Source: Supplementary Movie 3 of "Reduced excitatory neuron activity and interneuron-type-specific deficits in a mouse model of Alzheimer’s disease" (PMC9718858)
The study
The authors use two-photon calcium imaging through a cranial window in lightly anaesthetised mice to compare the spontaneous activity of excitatory neurons and two classes of inhibitory interneuron in the somatosensory cortex of APP/PS1 mice (an amyloid model of Alzheimer's disease) and non-transgenic littermates.

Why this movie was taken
It is an example recording of excitatory (pyramidal) neurons in cortical layer 2/3 of a non-transgenic control mouse, 8-11 months old, under 1% isoflurane, with no stimulus given. A virus carrying the calcium sensor GCaMP6s under the CaMKIIα promoter labels these neurons (grey, brighter when calcium rises; used as a proxy for action potential firing). Single panel, one field of view. The printed clock runs from 0 to 199 s over 333 frames, about 0.6 s per frame; the original acquisition was 5 Hz, so frames were probably averaged or skipped. No scale bar; the methods give about 1 µm per pixel and fields of about 160 × 100 µm.

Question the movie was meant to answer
What spontaneous calcium activity do individual excitatory neurons show in a control mouse, in which cells, how often, and how does it vary between cells?

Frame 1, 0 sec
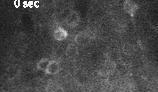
These are layer 2/3 pyramidal neurons of the somatosensory cortex, glutamatergic cells whose firing depends on recurrent and long-range excitation held in check by local inhibitory interneurons. When one fires, voltage-gated channels admit calcium, GCaMP6s binds it and brightens, and pumps and exchangers then clear it. This slow sensor typically takes a second or more to decay, so closely spaced spikes merge into one transient. With no stimulus, and with isoflurane strengthening GABAergic inhibition, any activity will be spontaneous, and the recording asks which control neurons fire, how often and how differently.

At the start most neurons look quiet. Several somata appear as faint rings, because the sensor fills the cytoplasm and is largely excluded from the nucleus; an adjoining pair shows this clearly, and dimmer cells barely rise above the surrounding neuropil, the mesh of dendrites and axons whose signal cannot be assigned to single cells. One neuron is much brighter, with its cytoplasm strongest along one side and its nucleus still darker. It may be in the middle of a calcium transient, but high sensor expression or raised resting calcium would look the same in a single frame. A fall back to baseline would favour firing; steady brightness would favour the alternatives. Silent cells may also be hidden in the dim background.

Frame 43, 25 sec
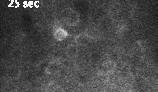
Firing comes in brief episodes that only some neurons share. Both members of the adjoining pair fade toward the neuropil by 4 s, so they were probably already in a transient at 0 s and are less quiet than I first thought. Between 6 and 7 s one of them brightens strongly again, and within about a second the brightest neuron and a cell at the upper edge rise too, while the pair's other member stays dim. A brightening confined to one of two touching cells argues against a shared focus shift; common excitation that brings only some cells to threshold fits better, though coincidence is possible. The pair's responder is faint again by 12 s, as spiking stops, calcium is extruded and GCaMP6s releases it.

The brightest neuron loses about a third of its signal by 12-14 s, climbs back to a second peak near 19 s and then holds a lower plateau. Two steep rises favour repeated bursts over high sensor expression or raised resting calcium alone, although either could set a bright baseline. The upper-edge cell, which faded by about 15 s, and the pair's other member both rise weakly at that second peak, a further hint of partly shared drive.

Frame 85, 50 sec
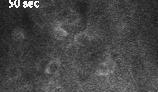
Activity passes between individual neurons, with no sign of the whole population firing together. The brightest neuron loses most of its signal between 27 and 33 s, lingers weakly and recovers slightly by 50 s. A fall spread over about 6 s outlasts GCaMP6s decay after one burst, so sustained firing probably waned, letting extrusion outpace calcium entry. Neighbouring outlines stay in place meanwhile, so focus drift is unlikely to be the main cause, and a bright cell that empties like this was not simply overexpressing the sensor.

Two touching central somata emerge as rings by 37 s; they lie apart from the pair seen at 0 s. The upper one then fires: it brightens from 38 s, peaks near 40 s with a short process lit beside it, and is mostly faded by 42 s, while its neighbour remains only an outline. A rise and fall within about 4 s fits a short spike train. On the opposite side a diffuse cell is brighter from about 28 to 31 s and fades by 36 s.

A previously hidden neuron at the far left appears at 46-47 s, peaks just after 47 s and is already fading by 50 s. Its rise within about a second and slower fall are typical of a transient, and show that silent cells can sit unseen in the neuropil. The lower-left neuron stays a modest ring.

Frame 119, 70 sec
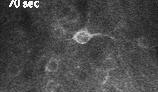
The upper cell of the central pair fires two separate bursts, and its lower neighbour fires between them. The upper soma is bright at 54 s, falls by 57 s and nears the neuropil by 60 s, as expected when spiking stops and calcium is extruded. At 60 s the touching lower soma lights up instead, then fades by 64 s. The upper cell stays faint until it brightens strongly again by 70 s. This alternation strengthens the case for separately controlled firing, although the softer field at 60 s suggests some focus drift.

The upper cell's processes brighten with its soma, reaching farther at 70 s. They are probably dendrites, where back-propagating spikes can open calcium channels, though focus also affects how far they can be followed.

The far-left cell fades by 54 s, supporting a brief transient. The initially brightest neuron stays weak, and the lower-left ring shows no clear burst, so activity remains concentrated in a few cells.

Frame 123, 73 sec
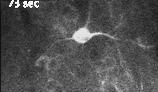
The upper central neuron drives its new burst up to a plateau, so 70 s was the start of the event and not its peak. Its soma goes from a ring to almost uniformly bright by 73 s, mostly within the first second or two. GCaMP6s would peak sooner after one spike, so the cell is probably firing a train, with calcium entering faster than it is extruded. The nuclear region fills in too, probably from bright cytoplasm above and below it or display saturation, although calcium binding to sensor inside the nucleus is possible.

Several processes brighten with the soma, including a thick one, a thinner one opposite and one rising from its top. This fits back-propagating spikes opening dendritic calcium channels, but the frames are too slow to show direction. The touching lower neighbour stays dark, again showing separate firing. The lower-left ring fades as a curved structure beside it appears, more likely a small tissue shift than activity.

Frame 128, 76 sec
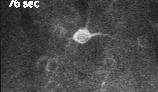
The upper central neuron has passed the peak of its burst and is starting to recover, with calcium removal now outpacing entry. Its soma stays near maximal until about 75 s, then the nuclear region darkens inside a still-bright cytoplasmic ring by 76 s. This slow start to the decline fits a long spike train, perhaps with a few late spikes, followed by extrusion and slow unbinding from GCaMP6s. Because the nucleus dims first, the earlier filling was more likely saturation or out-of-focus cytoplasm than nuclear calcium, which usually clears more slowly than cytosolic calcium.

The processes lose signal before the soma: the thin one opposite the thick process shortens early, and the thick one's far end fades. Thin dendrites have more membrane per volume, so they probably clear calcium faster. Focus contributes too, since the lower-left ring returns as the curved structure beside it fades, and another faint ring emerges on the right. Neither ring looks like firing, and the touching lower neighbour remains dark.

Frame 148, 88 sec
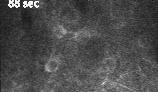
The upper central neuron fires a second burst on top of its first, then returns almost to baseline. Its soma keeps dimming after 76 s and has lost more than a third of its rise by 77 s, then jumps back to near maximal by about 78.5 s, when its processes can again be followed farther. A recovery within about a second needs renewed calcium entry, so spiking probably resumed, though a slight shift of the tissue plane may exaggerate the jump. From about 79 s the signal falls steadily, halving roughly every 3 s; it is weak by 86 s and barely above the neuropil at 88 s. A decline over several seconds fits extrusion of a large calcium load plus slow GCaMP6s unbinding, perhaps with a few late spikes. Its thick process shortens before the soma fades, again suggesting faster dendritic clearance. The nuclear region refills with the second burst, so its earlier dimming says little about nuclear calcium.

The touching lower neighbour stays dark throughout. By 88 s a cell on the upper left and the lower-left ring are brighter, possibly starting transients, but fine neurites appear at lower right simultaneously, so a focus shift could explain both.

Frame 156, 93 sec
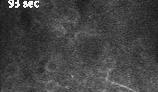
Somatic activity subsides over this interval, and no neuron starts a clear burst. The upper-left cell, which began to brighten just before 88 s, is strongest from 88 to 89 s and fades to the neuropil by 93 s. Its outline stays much the same as it dims, so a small transient from a few spikes, followed by calcium clearance, is the likelier reading, though it is far weaker than the upper central neuron's. The lower-left ring dims over a similar time, but it also changes outline, ending as a smaller ring, so part of its loss is probably tissue drifting through the focal plane. The upper central neuron stays near baseline, so its long burst has not restarted.

Meanwhile a kinked neurite at lower right becomes continuous and is strongest around 92 s. It may carry calcium from a cell outside the plane, but the tissue in view also changes there over these seconds, as a focus shift would produce. It rises toward a faint ring-shaped soma without any clear brightening there, so its parent is uncertain. A small spot near the lower centre appears just after 88 s, peaks near 90 s and weakens by 93 s, possibly a bouton, spine or dendrite in cross-section.

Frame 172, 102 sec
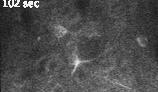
Several neurons become active again within a few seconds of each other. The upper-left cell begins to brighten by 96 s, is strong by 97 s, weakens by 100 s and rises again by 102 s, consistent with two bursts and partial calcium clearance between them. This makes a small transient near 88 s more plausible. A rounded central soma lights up with it at 97 s but largely fades by 99 s, so any shared drive recruits the two only briefly.

Just below that soma, a star-shaped structure appears faintly at 97 s, strengthens by 99 s, dips and is brightest at 102 s. Its radiating processes suggest a dendritic branch point or the edge of a soma cut by the focal plane; its parent cell is uncertain. A right-hand neuron, faint from 97 s, becomes a clear ring by 102 s.

Focus probably contributes to that last step: the kinked neurite, lost after 96 s, partly returns as the lower-left ring disappears. The surge at 102 s is therefore weaker evidence of synchronous firing.

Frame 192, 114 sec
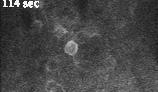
The central cells hand activity on: the star-shaped structure completes its event, and several seconds later the rounded soma just above it fires. The star is still gaining at 102 s, peaks near 104 s and stays strong to 106 s, then loses over half its rise by 108 s and is almost lost by 111 s. Calcium entry therefore probably continued for several seconds before extrusion and slow GCaMP6s unbinding took over. Focus changes too, since the kinked neurite flares near 105.5 s and then vanishes.

The rounded soma, which lit briefly at 97 s, is only a faint ring at 106 and 110 s and indistinct at 112 s, then becomes a bright cytoplasmic ring by 114 s, still rising. It was outlined at 110 s yet dim, so refocusing alone is unlikely and a new burst fits better. A short process points from it toward the star's former site, but the star was bright while this soma stayed weak, so they probably belong to different cells.

A small ring-shaped neuron at the left lights up from about 112.5 s, peaks near 114 s and is fading by the end, a brief burst overlapping the rounded soma's rise. The upper-left cell subsides to a modest signal, and the right-hand neuron fades by 110 s.

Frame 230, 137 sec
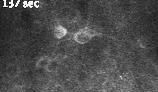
The rounded central soma reaches its peak and fires again before falling silent; after a quiet spell three other neurons become active in sequence. The rounded soma fills to near-uniform brightness at about 115 s, loses half its rise in roughly 2 s, brightens again near 120 s and is only a trace by 127 s. That second rise means renewed spikes reloaded the cytosol before extrusion had finished.

A cell at lower right brightens for 2-3 s around 125 s, and around 129 s no soma is clearly active. From about 133 s the left-hand member of the lower-left pair lights up as a ring and stays bright to 137 s, while its touching partner changes little and other outlines stay put, so this looks like a real transient and not drift. The upper-left cell, until then a diffuse patch, follows from about 136 s and brightens strongly within a second or so. About a second later the upper central neuron, sitting where the large burst occurred, becomes a cytoplasmic ring with a long process, probably a dendrite. Shared excitatory input could have recruited all three, but one coincidence cannot show that they are connected. The rounded soma stays dark, so recruitment is selective.

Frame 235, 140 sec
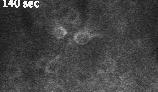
The three recruited neurons are now clearing calcium, but not in step. The upper-left cell starts to dim by 138 s and declines gradually, its nearly filled soma becoming a modest cytoplasmic signal by 140 s. The upper central neuron holds its brightness until about 138.5 s and has lost roughly half its rise by 140 s. The left-hand ring of the lower-left pair, the first to light, stays on its plateau until about 138 s and then fades nearly as fast. Spiking has probably waned in all three, leaving extrusion and slow GCaMP6s unbinding to lower the signal. The different durations suggest that any shared input started events whose lengths were then set cell by cell, for example by spike number or calcium buffering.

The upper central neuron's long process can be followed farthest at 138 s and then shortens while its soma is still bright, consistent with faster dendritic clearance, although a thin process also drops below the background sooner. A small structure on the right and a bright spot at lower right fade too, possibly with a little focus drift. No new soma fires clearly.

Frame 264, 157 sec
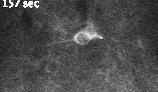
The upper central neuron returns to baseline and then starts a stronger event as the upper-left cell falls silent. Its signal is nearly lost by 143 s and only an arc of cytoplasm shows at 146 s. From about 150 s a shoulder beside the soma, with a short tapering process, brightens first and stays modestly raised; then between 156 and 157 s the whole cytoplasmic ring rises steeply, within about a second, with a thin process opposite. A spike train probably drives this calcium entry. Refocusing may sharpen the outline, since the tissue plane begins to change at the end, but the other established somata do not brighten with it. The early shoulder signal could be the base of a dendrite or a second, touching cell.

The upper-left cell brightens near 147 s while this neuron is faint, then fades by about 151 s, before it recruits. Their joint activity near 137 s was therefore not a fixed coupling. The left-hand ring of the lower-left pair brightens briefly near 150 s, as the shoulder first rises, while the tissue plane looks stable, so a small burst is more likely than drift.

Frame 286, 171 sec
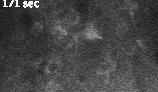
Activity shifts from the upper central neuron to the cell touching it, while neurons farther left join in before all subside. By 160 s the ring has nearly vanished and the former shoulder is a bright triangular soma with processes rising from its top and extending opposite the ring. So it is a second pyramidal neuron, and the short tapering process seen from 150 s is probably its own; the long, thin curved process at 138 s ended elsewhere and belonged to the ring. The triangular soma stays strong until about 164 s and fades slowly to 171 s, as expected after a spike train, with extrusion and sensor unbinding lowering the signal. Its lack of a dark nucleus suggests a cut through cytoplasm beyond it.

The leftmost ring-shaped cell, which fired at 114 s, returns by 158 s, peaks near 160 s, dims by 163 s, peaks higher near 166 s and is almost gone by 171 s, fitting two bursts. The upper-left cell follows, peaking near 168 s, so recruitment is staggered.

The ring's abrupt loss, a cluster of processes at left near 162 s and neurites at lower right at 162-164 s all coincide with a change in the tissue plane, so refocusing contributes to each of them.

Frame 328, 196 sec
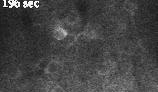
The triangular neuron fires again before its calcium has cleared, and activity then passes to the upper-left cell. The triangular soma has faded by 172 s but stays above the neuropil, stirs near 175 s and brightens clearly, with its tapering process, by 180 s. It dims at 183 s, remains clear at 187 s and is almost lost by 196 s. Renewed spiking probably reloaded the cytosol at least twice before extrusion won.

The upper-left cell, a faint patch at 175-178 s, flickers near 180 s, climbs from 183 s and nearly fills at 187 s. It then dims until about 193 s, as calcium is cleared, but is brighter again by 196 s as a one-sided cytoplasmic ring, probably because it resumed firing. The two neurons' events overlap but peak at different times, so any shared drive did not synchronise them. The leftmost ring brightens near 174-175 s and is gone by 179 s, probably a brief burst. The left-hand ring of the lower-left pair rises weakly near 181 s, a lower-right cell near 185 s and the upper-edge cell near 189 s, so activity briefly reaches cells long quiet.

The right-hand cell and the tapering process fade between 187 and 192 s. Other outlines change little then, so calcium clearance probably explains more of this than focus drift.

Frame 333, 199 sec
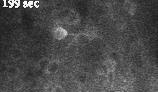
The upper-left cell stays active to the end of the recording instead of recovering. Its soma holds its signal for about 3 s, stronger along one side through most of the interval and slightly brighter and more evenly filled by 199 s. After firing stops, GCaMP6s should have dimmed noticeably in that time, so a few further spikes probably kept calcium entry in step with extrusion. The triangular neuron's site, meanwhile, stays a diffuse patch with no new burst.

A lower-right neuron, barely distinct from the neuropil at 196 s, shows a faint ring by 198 s and a modestly brighter soma by 199 s, and the upper-edge cell brightens over the same seconds. These may be the starts of transients, but the lower-left ring is lost and partly returns meanwhile, so focus may be shifting and the recording ends too soon to tell.

Overall, this control network fires sparsely and unevenly: a few pyramidal neurons burst repeatedly, sometimes overlapping, while others show only one or two brief transients or none that convinces.

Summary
Layer 2/3 pyramidal neurons fire when excitatory input overcomes inhibition. Spikes admit calcium, GCaMP6s reports it, and extrusion plus sensor unbinding restore baseline over seconds. This control network fires sparsely, with activity moving among a few cells. The brightest neuron at 0 s is the later upper-left cell: it peaks near 7 and 19 s, wanes by 33 s, and is active again near 89, 97, 103, 137, 147, 168, 187 and 199 s. The pair at 0 s is the later lower-left rings; the right one fires at 7 s and the left one again near 136 and 150 s. The upper central neuron fires near 40 and 53 s, then in the largest event, with peaks near 73 and 79 s, recovering by 88 s; it is also the ring-shaped neuron of 138 and 158 s. Its lower neighbour, the rounded soma, fires near 60, 98, 115 and 120 s. A star-shaped structure peaks near 104 s, and a triangular neuron touching the upper central one peaks near 160 and 180 s. Shifts of the tissue plane complicate dimmer changes, mainly at 71-80, 89-93, 102-107 and 158-166 s.

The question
The movie answers partly. Individual control neurons show spontaneous transients lasting seconds, sometimes overlapping but never involving the whole visible population. The upper-left cell is the most frequent, with at least nine rises in 199 s. The upper central neuron has about five episodes, one far stronger and filling soma and dendrites, whereas the far-left cell shows one clear transient, at 47 s. Some cells rise together, such as the upper-left and upper-edge cells at 7 s, but across eleven sites mean correlation is no higher than in time-shifted traces. In other work on layer 2/3 barrel cortex, 0.5% isoflurane left activity sparse and desynchronised, while 1.5-2% synchronised nearly all neurons (PMC4830828). Exact rates cannot be given: the plane moves, spikes merge, brightness depends on expression, and single spikes often go undetected in population imaging (PMC8060029), so quiet cells need not be silent. One control field also cannot show how amyloid changes activity.

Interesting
First, the upper central neuron's processes brighten with its soma at 73 s, and by 76 s its thick process has lost about two thirds of its rise while the soma has lost only about a quarter. This could mean back-propagating spikes with faster dendritic clearance. I am fairly confident of the shared activity, less so of the clearance because focus shifts and the soma may be near display saturation. Faster volumetric imaging with a structural marker would test it.

Second, the star-shaped structure stays bright from about 102 to 106 s and fades while the rounded soma above stays weak. It could be the edge of a pyramidal soma with basal dendrites, a local dendritic event or, less likely, an off-target cell. Identity is uncertain; a z-stack and post-hoc staining for neuronal and astrocytic markers would settle it.

Third, the longest changes of tissue plane, at 71-80 and 158-166 s, coincide with the two largest somatic events. They last seconds, too long for single breaths, so fluctuating anaesthetic depth or small body movements might link motion and activity; coincidence is equally plausible with two cases, so confidence is low. Simultaneous EEG, respiration recording and a calcium-independent reference would separate these.

